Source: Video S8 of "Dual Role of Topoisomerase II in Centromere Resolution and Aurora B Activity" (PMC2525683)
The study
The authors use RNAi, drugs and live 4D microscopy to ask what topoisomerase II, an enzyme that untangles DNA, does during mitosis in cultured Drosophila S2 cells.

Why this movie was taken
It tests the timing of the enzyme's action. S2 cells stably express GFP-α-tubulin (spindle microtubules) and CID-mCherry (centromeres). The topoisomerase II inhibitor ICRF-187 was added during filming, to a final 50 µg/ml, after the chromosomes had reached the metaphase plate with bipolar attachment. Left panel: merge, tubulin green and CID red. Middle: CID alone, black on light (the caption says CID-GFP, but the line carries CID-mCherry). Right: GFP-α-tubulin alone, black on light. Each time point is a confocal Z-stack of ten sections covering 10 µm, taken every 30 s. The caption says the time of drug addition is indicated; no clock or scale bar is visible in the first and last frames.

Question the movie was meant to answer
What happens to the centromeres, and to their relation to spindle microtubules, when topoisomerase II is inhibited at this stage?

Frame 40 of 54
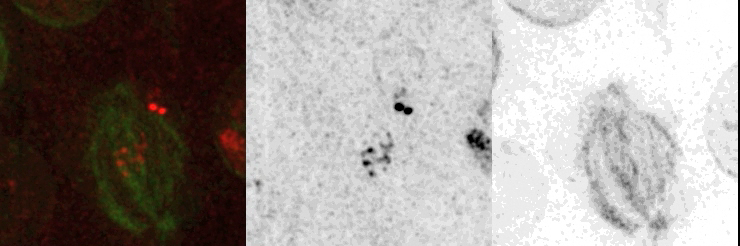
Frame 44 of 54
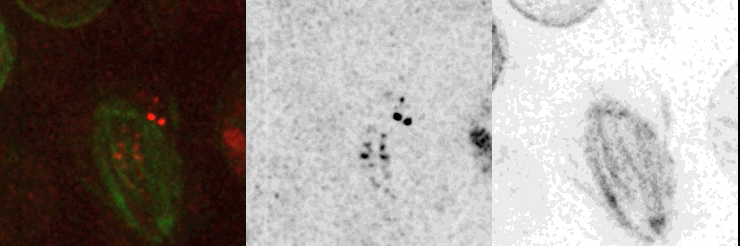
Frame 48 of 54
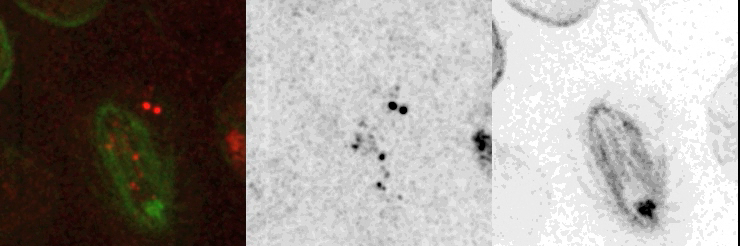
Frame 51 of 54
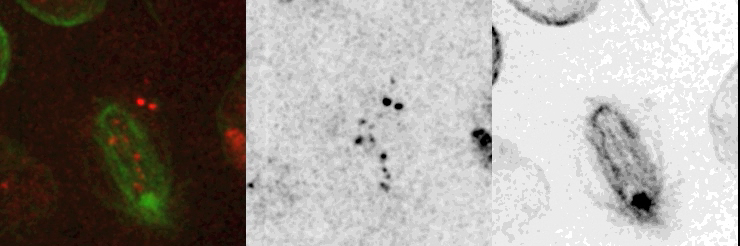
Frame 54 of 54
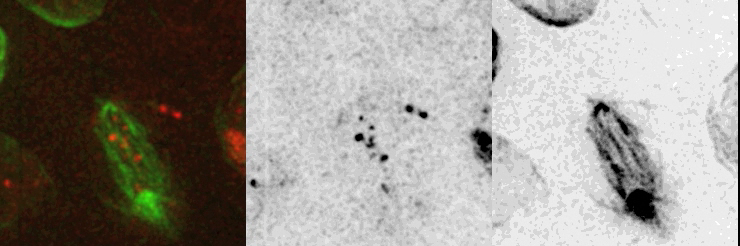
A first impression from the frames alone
The anaphase-like spindle appears to reverse into a narrow, refocused, metaphase-like form instead of making a midzone. Seen: after the poles thin out and the bundles bow into a wide barrel, the spindle narrows to about half its width by eye and shortens noticeably. Both ends condense, long fibres run through the middle, and no central band or furrow appears by frame 54. Display brightness rises late, so the geometry is stronger evidence than the intensity. Established: untangled cells normally go on to a central spindle and cytokinesis. Inference: the cell may have left metaphase only partly and returned to a Cdk1-high spindle, or the anaphase look may have been a mechanical relaxation. Delayed telophase remodelling around unsegregated chromosomes is a third option.

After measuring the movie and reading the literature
Spindle narrows after failed anaphase, not clear reversal
In one fly cell (1 of 1 filmed with the drug added at metaphase), the spindle swelled and then narrowed to its earlier width without a visible midzone, but it stayed long and its centromeres did not re-form a plate, so this looks more like a failed anaphase than a return to metaphase.

This rests on one cell. No other movie has the drug added at metaphase, and none of the decisive markers (cyclin B, DNA, midzone protein, membrane) is present. The geometry can be judged; the cause cannot.

After the drug is added at frame 3 the spindle stays metaphase-like until about frame 30. The poles then lose tubulin and the spindle swells into a barrel, from about 50 to 101 px wide. From frame 41 it narrows again, and two methods agree that its metaphase width is regained by frames 50-54. That part of the observation is confirmed. Late brightening is not used, since neighbours brighten too.

Whether it becomes metaphase-like is mixed, mostly no. Length falls only 10-13% from its peak and stays about 25% above frames 28-32. Centromeres, a plate across the spindle until frame 28 (axial spread 5-6 px, lateral 12-14), end as a string along it (about 20 and 5-8). Against my reading, the equator, filled at frame 44 (ratio 1.06), darkens relative to its flanks again by frame 54 (0.78; metaphase 0.59-0.69), while the undrugged control moves the other way, 0.50 to 1.29. The profile shows that this is mainly one bright blob at the lower end, where a detached centrosome lay; the upper half has not regained its metaphase brightness. So one pole refocuses and the other barely does.

No midzone appears in this cell by about 12 minutes, while the same measure finds one in S7. S9, with drug an hour earlier, also ends elongated with axially spread centromeres and no clear midzone, but it stays 35-49 px wide throughout and keeps a darker equator. The swelling and narrowing is therefore 1 of 1 here and 0 of 2 elsewhere. A test for asters was uninformative and that argument is dropped.

The best reading, at about 65%, is an abortive anaphase: entangled sisters restrain elongation, bundles bow and then draw together. Fixed ICRF-187 cells do show anaphase bridges, and cyclin B falls in TOPO II-depleted anaphase, but neither was measured in this cell. Restored Cdk1 activity remains possible.

The paper does not report it: Fig. 4B stops at 13:00, about frame 29, and the text discusses attachment only. The nearest work opened, PMC4686863, shows aborted cytokinesis in ICRF-treated PICH-null chicken cells, without this spindle sequence. What is left as new is that sequence, in one cell.

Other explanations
1. Return to a Cdk1-high, metaphase-like state (about 12%). For: width back to metaphase, no midzone, lower pole refocuses, centre/flank ratio partly returns. Against: length, upper half-spindle and centromere layout do not. Untested: cyclin B.
2. Mechanical relaxation, cell-shape change, or light/drug damage (about 18%). For: swelling within about 3 min; one long-imaged cell; no vehicle control filmed at this stage. Against: dark gaps beside the cell stay at about 70-80 px each side for most frames 8-50, but the edge is faint and right-hand values vary (69-84; 51 at frame 53), so this is weak.
3. Display, focus or threshold artefact (about 5%). Against: two width methods agree and bundles are visible.
4. Slow telophase whose midzone forms after frame 54: a variant of the favoured reading, not separable from it because the movie ends.

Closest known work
Nearest: PMC4686863 (opened, passages): ICRF-193-treated PICH-null DT40 cells show nondisjunction and often abort cytokinesis. Same: topo II inhibition, failed division. Different: chicken cells, PICH absent, no spindle-width sequence in passages read. 
PMC2525683 (source, opened): same movie; does not describe this part. 
PMC6706241 (opened, passages): in S2 cells non-degradable cyclin B prevents normal spindle elongation and delays anaphase; no topo II block in passages read. 
PMC3080273 (opened, passages): normal S2 anaphase B baseline (8.6 um plus about 5 um). 
PMC3149067, PMC2928297, PMC4207652, PMC5451211: search openings only. 
Left as new: a barrel-then-narrow spindle sequence without visible midzone in one S2 cell drugged at metaphase.

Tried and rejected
Spindle intensity over time: neighbours and background change too. External-fibre texture as a sign of asters: uninformative, fails on the S7 positive case. First CID spot detection was contaminated by the bright doublet and replaced by a masked version. Cell outline: no clear change, faint edges. S9 masks sometimes merge with a neighbour in the a check profile (frames 100, 120); the Otsu mask in a check gave width 35-49 px throughout with no barrel. S7 mask failed at frame 18. S6 supplement has no text layer, so viewed as image.

